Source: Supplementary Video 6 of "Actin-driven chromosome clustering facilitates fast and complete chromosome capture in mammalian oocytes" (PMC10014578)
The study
The authors film live porcine oocytes, and use drugs and injected constructs, to learn how chromosomes behave between nuclear envelope breakdown (NEBD) and assembly of the first meiotic spindle, and what the cytoskeleton does in this period.

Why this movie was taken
It is a close-up, three-colour view of a small region with chromosomes in live oocytes. EGFP-UtrCH (green) labels F-actin, mScarlet-hCenpC (magenta) labels kinetochores, and H2B-Snap with SiR-647 (blue) labels chromosomes. After a title card there are two parts, one oocyte each: part I without nocodazole; part II with nocodazole, which depolymerises microtubules (on-screen label "+ Nocodazole"). White arrowheads were added by the authors to mark sites of interest. The clock is minutes:seconds; the last frame, in part II, reads 03:00. The movie caption does not state the clock's zero point, and the frame interval is not given. Scale bar 2 µm.

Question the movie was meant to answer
How are F-actin, kinetochores and chromosomes positioned and moving relative to one another after NEBD, with and without nocodazole?

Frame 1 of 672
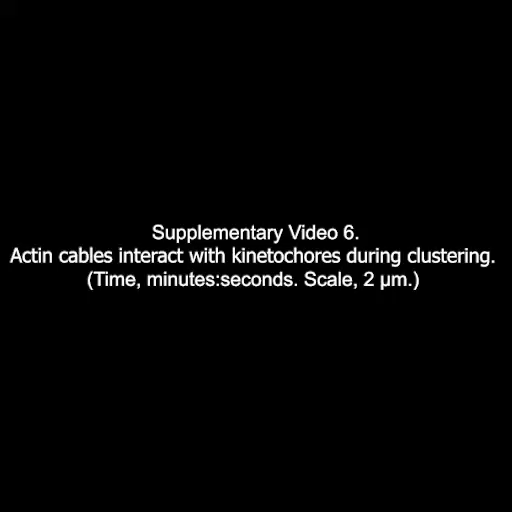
The system is a fully grown porcine oocyte resuming meiosis. It carries paired homologous chromosomes, bivalents, that have been held in a large nucleus; at nuclear envelope breakdown they are released into a cell far larger than the spindle that must capture them. Mammalian oocytes generally lack centriolar centrosomes, and in other work their spindles assemble slowly from acentrosomal microtubules, so scattered chromosomes have to be gathered before or while the spindle forms. F-actin could help: in starfish oocytes, an actin network that contracts by disassembly brings distant chromosomes within reach of microtubules. Kinetochores, built on centromeric chromatin containing CENP-C, are best known as microtubule attachment sites, so a link between them and actin would be unusual.

UtrCH binds F-actin, CENP-C marks kinetochores and H2B marks chromatin, so the movie can test whether actin contacts kinetochores specifically or merely surrounds chromosomes, and whether the two move together. Nocodazole then asks whether any such behaviour survives without microtubules.

No oocyte is visible yet, so its state cannot be judged. The title card says actin cables interact with kinetochores during clustering, which is the authors' interpretation; contact, coordinated movement and pulling force are separate claims for the coming frames to support.

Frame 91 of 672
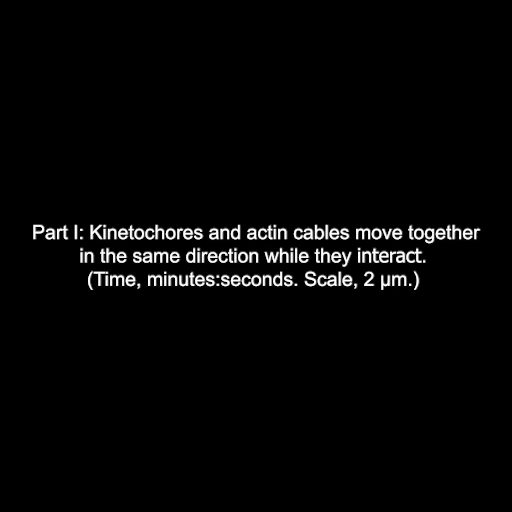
No oocyte has appeared yet, so the system cannot be said to have changed; a second card only introduces part I, the oocyte with intact microtubules, and states the authors' claim that kinetochores and actin cables move together in the same direction while they interact.

That claim is narrower than clustering, and several mechanisms could produce it. A cable coupled to a kinetochore could tow the chromosome; the chromosome, moved by microtubules, could drag the cable; or both could ride passively in a contracting network or cytoplasmic flow. Towing through the kinetochore would predict that the CENP-C spot leads and the H2B-labelled arms trail, that the pair moves relative to neighbouring actin and chromosomes, and that the shared motion ends when contact is lost. Bulk flow would carry everything nearby alike. Because microtubules are present in part I, co-movement here cannot by itself assign the force to actin.

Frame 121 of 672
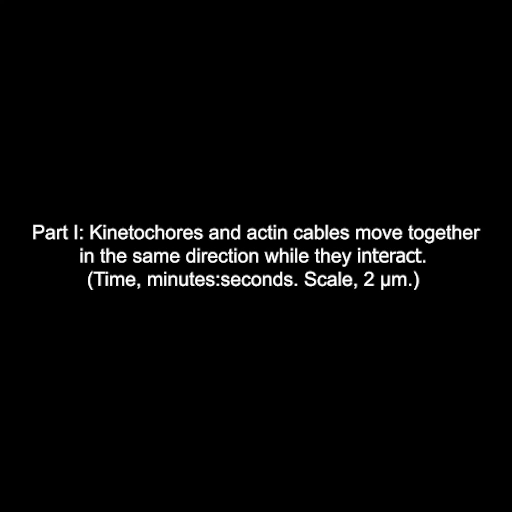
The oocyte has still not been shown: the same part I card is on screen, so this interval adds no evidence about actin, kinetochores or chromosomes, and the lack of change says nothing about whether the system is quiet or active. The authors' statement that kinetochores and actin cables move together remains a claim to be tested, and none of the alternatives set out earlier, towing by actin, dragging by the chromosome or shared bulk flow, has gained or lost support.

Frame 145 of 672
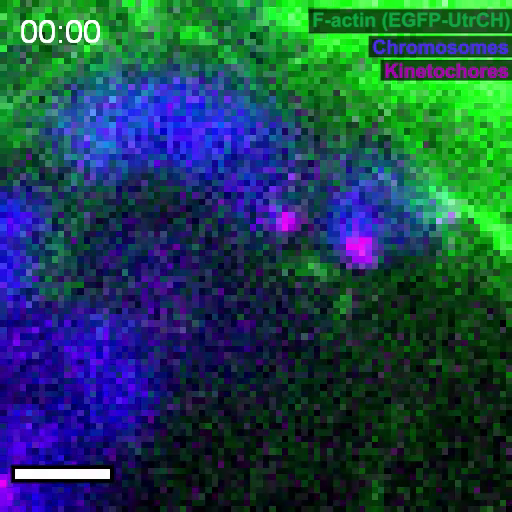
The oocyte now appears at 00:00, with its chromosomes lying along the boundary between an F-actin-rich zone and an actin-poor one. The actin-rich side is probably cytoplasm and the poor side former nuclear space; a companion movie of this study shows the nuclear region after NEBD as an actin-poor area with a bright F-actin border, but no envelope marker confirms this here. UtrCH brightens into a line along that boundary, reaching the flank of the rightmost chromosome.

Two bright CENP-C foci, roughly 1.6 µm apart, sit on the edges of separate-looking H2B masses, both facing the actin-poor side. They may belong to different chromosomes or be the two ends of one bivalent whose connection is out of focus. A fainter third CENP-C signal overlaps the bright actin line itself, so a kinetochore may already touch F-actin there, although it is too weak to be sure. Short UtrCH segments, clearly above the local background, lie beneath the gap between the paired foci, about 1 µm from each and joining neither. Proximity at this resolution does not show attachment, and a single time point says nothing yet about towing, dragging or flow.

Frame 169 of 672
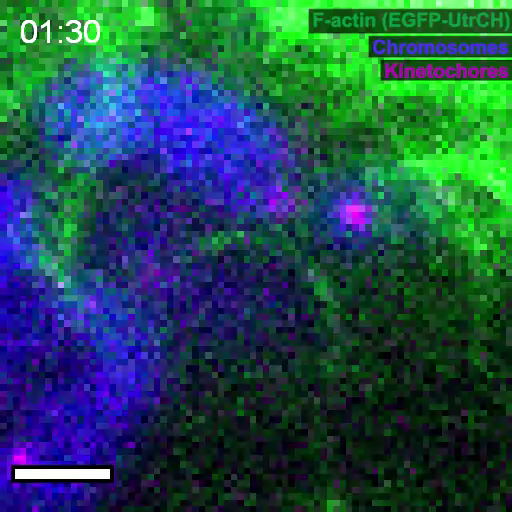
The chromosomes and the actin boundary shift together between 00:00 and 01:30, which looks more like shared movement than the towing of one kinetochore. The right CENP-C focus moves about 0.7 µm toward the actin-rich zone and its neighbour about 0.4 µm, while their spacing stays near 1.6 µm. A third focus, on the distant lower-left chromatin, moves a similar distance in roughly the same direction, and the bright UtrCH boundary retreats that way too. Network flow, or drift of the whole oocyte, could explain this; the path within these 90 s is not shown.

The right chromosome probably also turns or leaves the focal plane, because its H2B area shrinks and its kinetochore now lies near the middle instead of at the edge.

Thin UtrCH strands are now clearer, one crossing the actin-poor region below the pair and others along the left chromatin, supporting the earlier suspicion of cables. None visibly ends on either of the paired kinetochores, so coupling remains unproven.

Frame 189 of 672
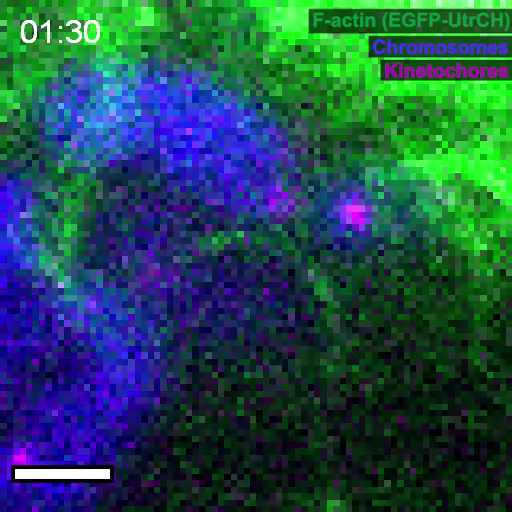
The oocyte has not advanced: the clock still reads 01:30 and the same time point is being held, so the unchanged positions of kinetochores, chromatin and F-actin do not mean that movement paused or that the network reached a stable state.

The held view does sharpen what attachment would require. The UtrCH strand below the paired kinetochores has its visible upper end roughly 1.5 µm from either CENP-C focus, and the shorter segment beside it stops about 1 µm from the left one. These could be parts of cables that continue to the kinetochores too faintly or out of focus to detect, or filaments that merely pass nearby. Later time points could separate these: a coupled strand should keep its geometry with one kinetochore as that kinetochore moves relative to its neighbours.

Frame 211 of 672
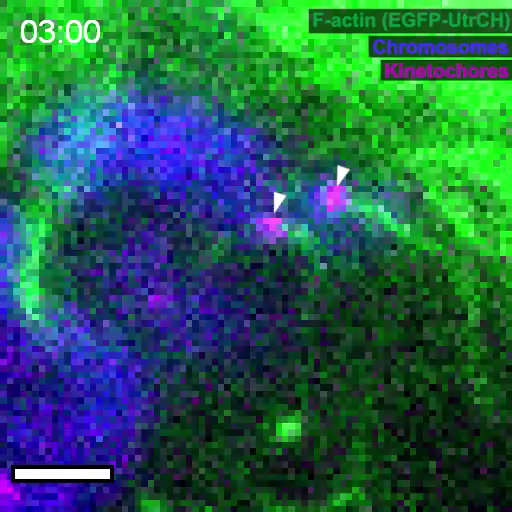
Both paired kinetochores now contact, or lie within about a pixel of, F-actin cables, the clearest candidates for coupling so far. Between 01:30 and 03:00 a UtrCH strand appears at each arrowed CENP-C focus. The right one, about 1.3 µm long, runs toward the actin-rich border; the left one is shorter, passes toward the right chromosome and bends faintly into the actin-poor region. The arched strand seen below the pair is no longer there; it may have swung or grown onto the left kinetochore, or left the focal plane.

The pair no longer moves as one. The left kinetochore shifts roughly 0.5 µm toward the actin-poor side with the left chromatin, whereas the right shifts a similar distance in a different direction, closing their spacing to about 1.4 µm. Uniform drift therefore cannot explain everything, though rotation could contribute. The right kinetochore's net displacement points away from its visible cable, so these positions do not show that cable towing it; pushing, dragging, microtubule forces or a cable newly formed after the movement remain possible.

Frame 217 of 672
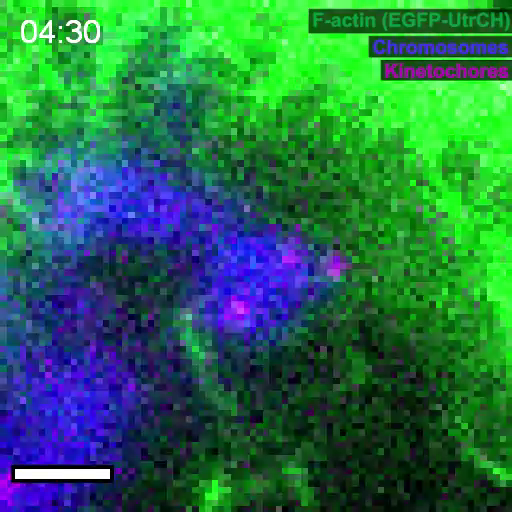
The chromosomes now move away from the actin-rich zone and into the actin-poor region, reversing the direction seen before 01:30. Between 03:00 and 04:30 the paired kinetochores give way to three CENP-C foci on or beside a more compact H2B mass. If the rightmost focus is the former right kinetochore, its net shift is about 1.5 µm. The middle focus fits at least as well, because it keeps the pair's spacing near 1.5 µm and moves as the chromatin does, in which case the rightmost focus is a newcomer; identities are therefore unsafe. The chromatin to the left shifts inward by just under 1 µm as well, and bright UtrCH signal advances behind it, so inward network movement or oocyte drift could contribute; the compact mass may also be turning or entering focus.

Neither cable seen at the kinetochores remains visible there, so those contacts were brief or left the focal plane. A UtrCH strand about 2 µm long now runs through the actin-poor region, its upper end at the chromatin edge and roughly 1.2 µm from the nearest focus. It could be a released or reoriented cable or a new one, so sustained towing is still not shown.

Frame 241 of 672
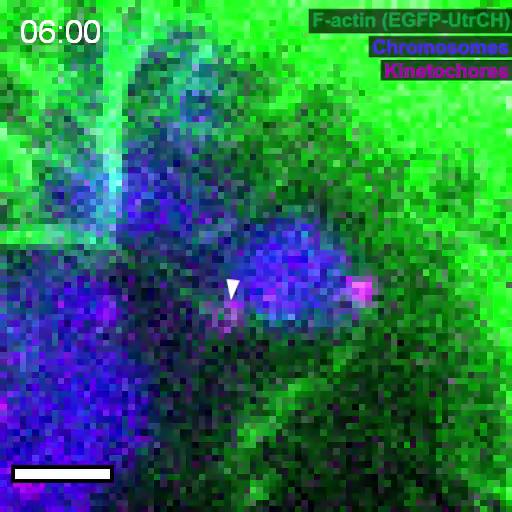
The central chromosome mass shifts on, and a CENP-C focus now lies outside it across a small gap, which could mean that one kinetochore is held back. Between 04:30 and 06:00 the H2B mass moves about 0.75 µm, as does the rightmost CENP-C focus, assuming its identity is kept; the arrowed left focus sits almost where the left kinetochore was, just outside the chromatin. Their spacing grows from about 2.2 to 2.7 µm. If these are the two ends of one bivalent, it has stretched or turned into the focal plane, and microtubules or actin could hold the lagging end. However, a fainter CENP-C patch remains inside the mass, where the left kinetochore would be had it travelled with the chromatin, so the dim, diffuse arrowed focus may instead be another kinetochore entering focus.

Faint UtrCH signal touches the arrowed kinetochore, but no clear cable leads away, so an actin tether is only a possibility. A different, brighter strand points toward the right kinetochore, fading about 1 µm short of it. F-actin bundles also appear among the chromatin beside the actin-rich zone, although their grid-aligned edges make that shape unreliable.

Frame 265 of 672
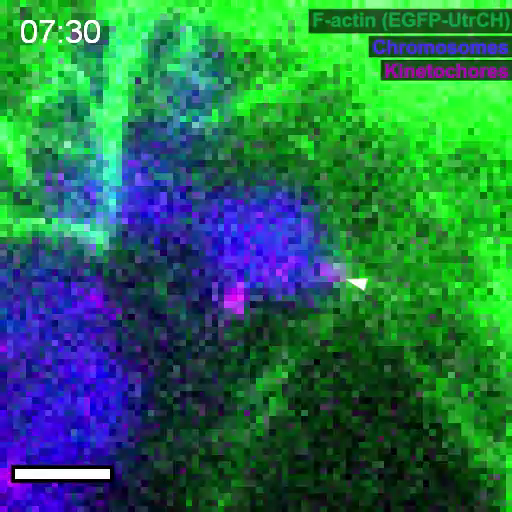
The chromosome mass swings back between 06:00 and 07:30, closing the gap to the arrowed left kinetochore, as expected if the two are linked but not proof of it. The H2B mass and the right CENP-C focus each move about 0.8 µm, obliquely: part sideways toward the left focus and part toward the actin-rich zone. The left focus shifts only about 0.2 µm and again touches chromatin, and the spacing falls from about 2.7 to 2.1 µm. The actin border on the other side of the actin-poor region shifts about 0.6 µm toward the actin-rich zone too, so network movement can explain that part, whereas the left chromatin and its actin bundles move only 0.2-0.3 µm, arguing against whole-oocyte drift. The sideways part would fit a stretched bivalent relaxing or one end being released. The right focus also dims as the left brightens, so tilting through the focal plane is an alternative.

UtrCH signal now overlaps the outer edge of the arrowed right kinetochore, and faint signal lies between it and the strand below, but no continuous cable is resolved. The kinetochore's path does not follow that strand, so contact is plausible whereas towing by it is not supported. Microtubules remain a possible source of the reversal.

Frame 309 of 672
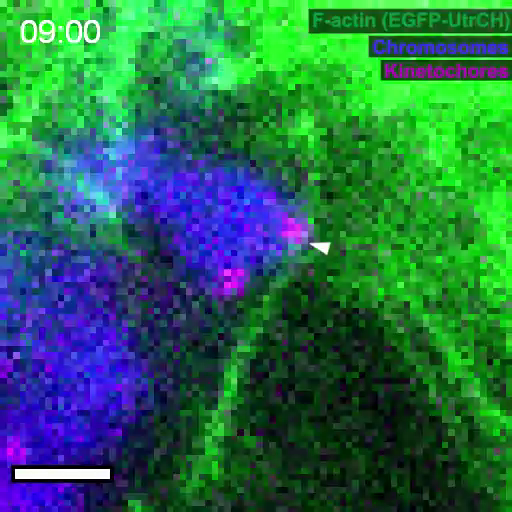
The right kinetochore and an F-actin cable now move together, the strongest evidence so far that they are linked. Between 07:30 and 09:00 the strand below the chromosome becomes a nearly continuous cable about 5 µm long. Its upper end runs along the chromatin edge to the arrowed CENP-C focus. As that focus moves about 1.1 µm, the upper cable shifts by a similar amount while its far end moves much less, so the cable appears to swing, although a different filament coming into focus could look similar.

The left kinetochore, left chromatin and the border of the actin-poor region all shift about 0.3-0.8 µm toward the actin-rich zone, so that component is largely shared drift or network movement. What remains is a sideways movement of roughly 0.9 µm by the right kinetochore and the upper cable, nearly at right angles to the cable. Shortening of this cable would pull along its length, so the geometry suggests the two swing sideways together, with either one able to carry the other. The paired foci close to about 1.7 µm, continuing the apparent relaxation or rotation, and microtubule forces remain possible.

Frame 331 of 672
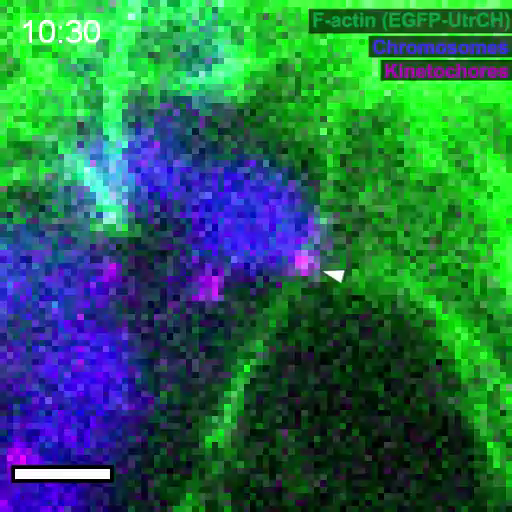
The right kinetochore now moves toward the cable's far end, the first step whose direction fits a pull along that cable. Between 09:00 and 10:30 the arrowed CENP-C focus shifts about 0.7 µm toward the actin-poor region while the distant lower-left focus barely moves, so drift contributes little. The kinetochore drops to the lower corner of its H2B mass, which mainly shifts sideways by less, so the chromosome is probably also turning.

Cable shortening is not established, however. The cable's middle swings about 0.4 µm toward the same side as the chromosome, and its upper end now fades roughly 0.6 µm short of the focus, although UtrCH signal still touches the chromatin edge there. The left focus moves about 0.5 µm the other way, widening the pair to about 2.0 µm, so the relaxation has reversed; microtubules pulling opposite ends of a bivalent could do this too.

F-actin also strengthens along the opposite border of the actin-poor region, suggesting the surrounding network is reorganising.

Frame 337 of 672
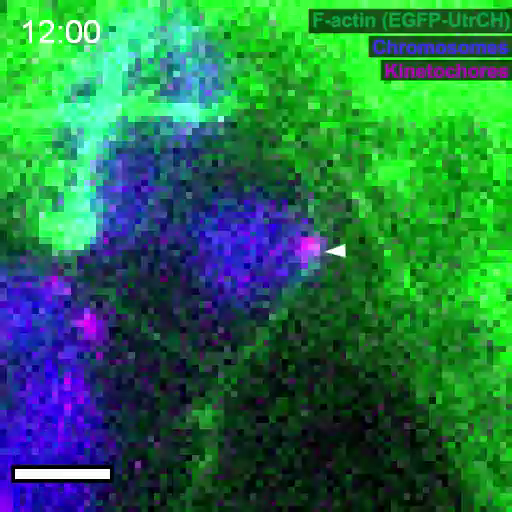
The right kinetochore regains its actin contact and holds nearly still while the chromatin and actin around it shift, which fits an attachment or anchor better than towing. Between 10:30 and 12:00 the arrowed CENP-C focus moves only about 0.35 µm, slightly away from the cable's far end, whereas the left chromatin and the far border of the actin-poor region shift about 1.1-1.2 µm away from the actin-rich zone and the bright actin bundle about 0.7 µm. Its H2B mass moves about 0.5 µm in that direction too, so the chromosome probably turns about this kinetochore. UtrCH signal again runs along the chromatin edge from the focus into the cable, which dims without clearly shortening.

The cable is now forked: a new, thinner strand about 2 µm long leaves it partway down and reaches the left chromatin, so actin spans the gap between the two chromosome groups. The left partner kinetochore is no longer visible and has probably left focus. The bright focus now on the left chromatin is not that partner: a dimmer focus already sat on this chromatin at 10:30, and its displacement matches the chromatin's own shift. The stronger actin border noted at 10:30 has become diffuse, so it was transient or moved out of plane.

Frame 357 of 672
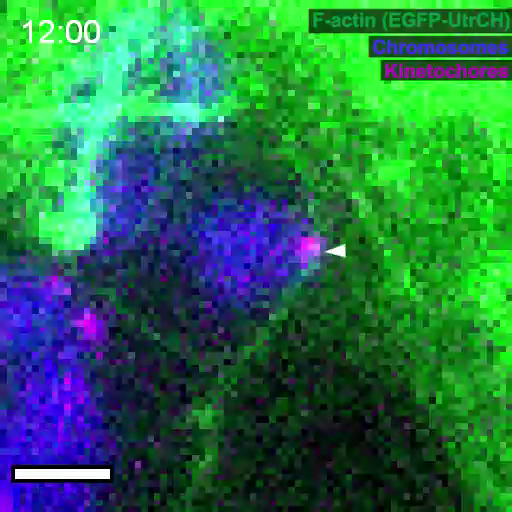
The oocyte has not advanced: the clock still reads 12:00, so the fixed positions of kinetochores, chromatin and F-actin come from one held time point and do not show a stable attachment or a pause in movement.

The held view shows how ambiguous the contact remains. UtrCH signal lies directly under the arrowed CENP-C focus, but then follows the chromosome's edge for roughly a micrometre before continuing as a separate cable. The filament could therefore be bound at the kinetochore, adhere along the chromatin surface, or simply pass close to both. The thin branch to the left chromatin ends about 0.8 µm from the brightest CENP-C focus there, so it touches or nears chromatin without visibly joining that kinetochore, and a resolvable actin link is not evident at every kinetochore in this plane. My earlier preference for an anchor over towing rested on a single 90 s step and should be held loosely, since microtubules could equally have steadied that kinetochore.

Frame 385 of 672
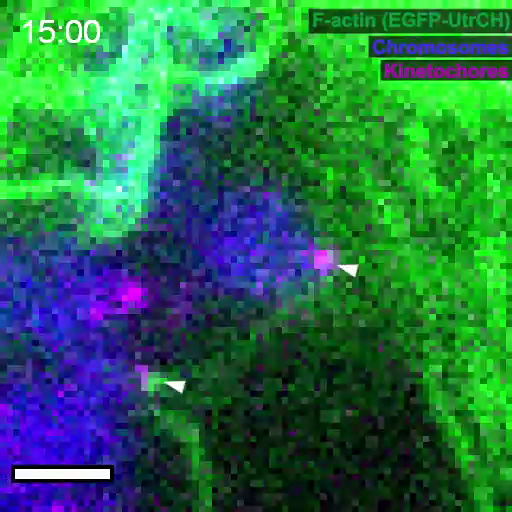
The chromosomes draw closer between 12:00 and 15:00, the first net gathering across the gap, while F-actin continues to span between them. The brightest left CENP-C focus and the right kinetochore close from about 4.9 to 4.3 µm by 13:30, each moving inward by 0.3-0.4 µm, but only to about 4.1 µm by 15:00. In that second step both shift about 0.8 µm sideways in much the same direction, together with the left chromatin and its adjoining actin bundle, so shared network movement or drift explains most of it. The right kinetochore's late outward shift therefore says little about whether it is anchored.

At 13:30 the cable still lines the right chromosome's edge close to its kinetochore and runs to a sharp bend beside the left group. At 15:00 that stretch persists as a fainter, broader band, and a strand curves up almost to a newly visible, arrowed CENP-C focus on the left chromatin. Actin thus probably links both groups rather than switching from one to the other, although the join to either kinetochore is not resolved. The left group moves across the strand's visible length rather than down it, so simple towing is unsupported, and microtubules could contribute.

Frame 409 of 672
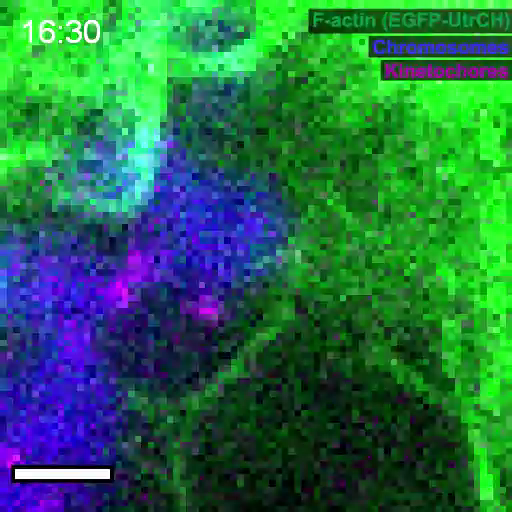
The chromosomes continue to gather, but now the right one does most of the moving. Between 15:00 and 16:30 its H2B mass shifts about 0.8 µm toward the left group, whose brightest CENP-C focus moves only about 0.25 µm, and the chromatin between them nearly meets. The actin bundle beside the left group retreats about 0.4-0.7 µm, so network movement may carry part of this.

The arrowed right kinetochore is no longer visible at the outer edge. A focus now on the inner, lower side would require a 2.6 µm jump, so it is more likely the faint signal previously between the groups coming into focus as the chromosome turns or changes depth.

A forked UtrCH cable now runs from beside the right chromosome's outer edge into the actin-poor region, with a faint branch to the left chromatin. This favours the earlier idea of actin linking both chromosomes, but the cable passes about 1.2 µm from the new focus, so kinetochore towing is unsupported and microtubules remain possible.

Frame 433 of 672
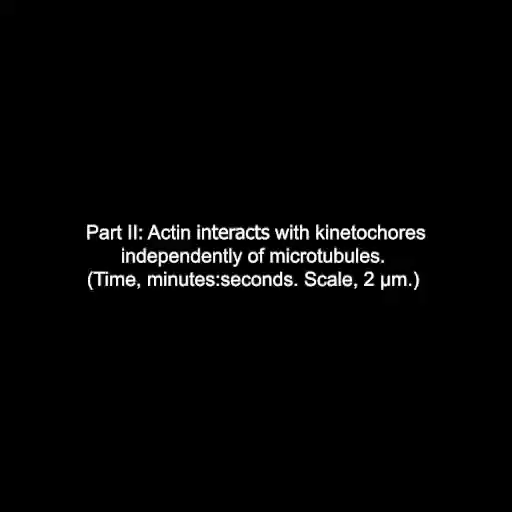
The first oocyte shows nothing further: it is held at 16:30 until a card introduces part II, so its record ends with the chromosomes closer together but the force that moved them unassigned. Across part I, F-actin cables touched or lay near kinetochores repeatedly but intermittently, and from 12:00 a forked cable spanned the two chromosome groups. Only the 07:30-09:00 step showed clear joint movement of a kinetochore and a cable, and that was sideways rather than along the cable.

The new card claims that actin interacts with kinetochores independently of microtubules. If cables still meet CENP-C foci in nocodazole, microtubules are not needed to maintain that contact. If the two also move together, microtubule pulling becomes an unlikely cause, but flow or contraction of the whole actin network would still need excluding. Contact alone would not show that actin moves chromosomes. This movie has no microtubule marker to confirm depolymerisation, and in other cells microtubule loss releases GEF-H1, which activates RhoA and can increase actomyosin contractility [PMC7399486], so actin in the treated oocyte may not behave normally.

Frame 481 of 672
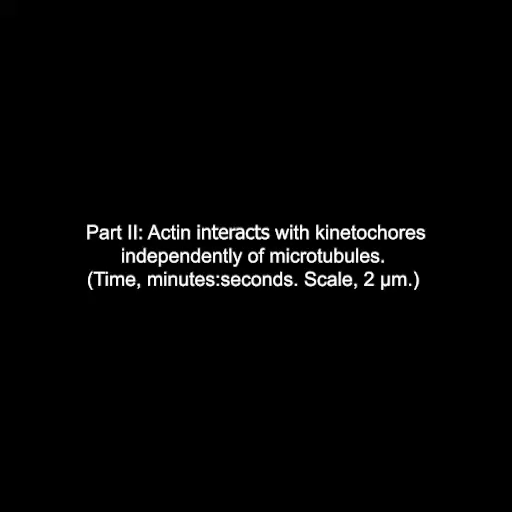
The nocodazole-treated oocyte has not been shown yet: the same part II card is on screen, so this interval adds no evidence about whether F-actin cables meet kinetochores without microtubules. The authors' statement remains a claim to be tested, and the lack of change says nothing about how active the treated oocyte is.

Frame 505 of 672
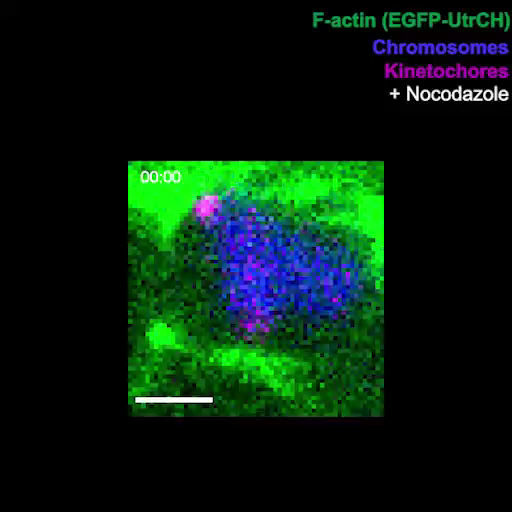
In the nocodazole-treated oocyte, F-actin still reaches a kinetochore, so microtubules are probably not needed to keep the two close. At 00:00 the brightest CENP-C focus sits at one corner of the H2B mass and abuts a dense UtrCH patch, with signals overlapping at its edge. F-actin also lines other sides of the chromosome, so that contact could simply reflect a chromosome pressed against the network rather than binding at the kinetochore.

A weaker, more diffuse CENP-C signal lies at the opposite end, about 3 µm away. The two may be the ends of one bivalent, the dimmer one partly out of focus, although the H2B mass is broad and may include a second chromosome. A UtrCH band passes within about 0.5-0.8 µm of the weak focus without visibly joining it.

Movement cannot be judged from one time point. A specific link would predict that the bright kinetochore and its adjoining actin keep their contact as they move relative to the rest of the chromosome and network.

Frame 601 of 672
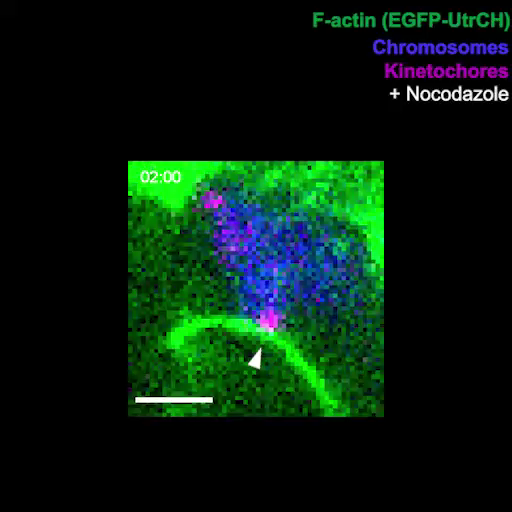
F-actin makes and keeps contact with a kinetochore in nocodazole, so microtubules are probably not needed for this link. The cable arrives first: between 00:00 and 00:30 it shifts about 0.6 µm to meet the lower kinetochore, which barely moves. They still touch at 02:00, after a slight separation at 01:30, while the cable's bent left part swings about 0.5 µm up by 01:00 and back down below its starting level, so sustained attachment is more likely than chance crossing. The kinetochore sits partway along the cable, not at its end.

In the last 30 s, kinetochore and cable move together toward the broad side of the chromosome, by about 0.4 and 0.5 µm, while the kinetochore at the opposite end shifts only about 0.1 µm and the surrounding dense actin stays put. That argues against whole-oocyte drift and suggests actin carries this end. Chromatin tapers to the contact, hinting at tension, but the two foci stay 3.2-3.5 µm apart, and their reversed brightness suggests tilting. Local network flow, cable sliding or myosin pulling remain possible; cable shortening is not shown.

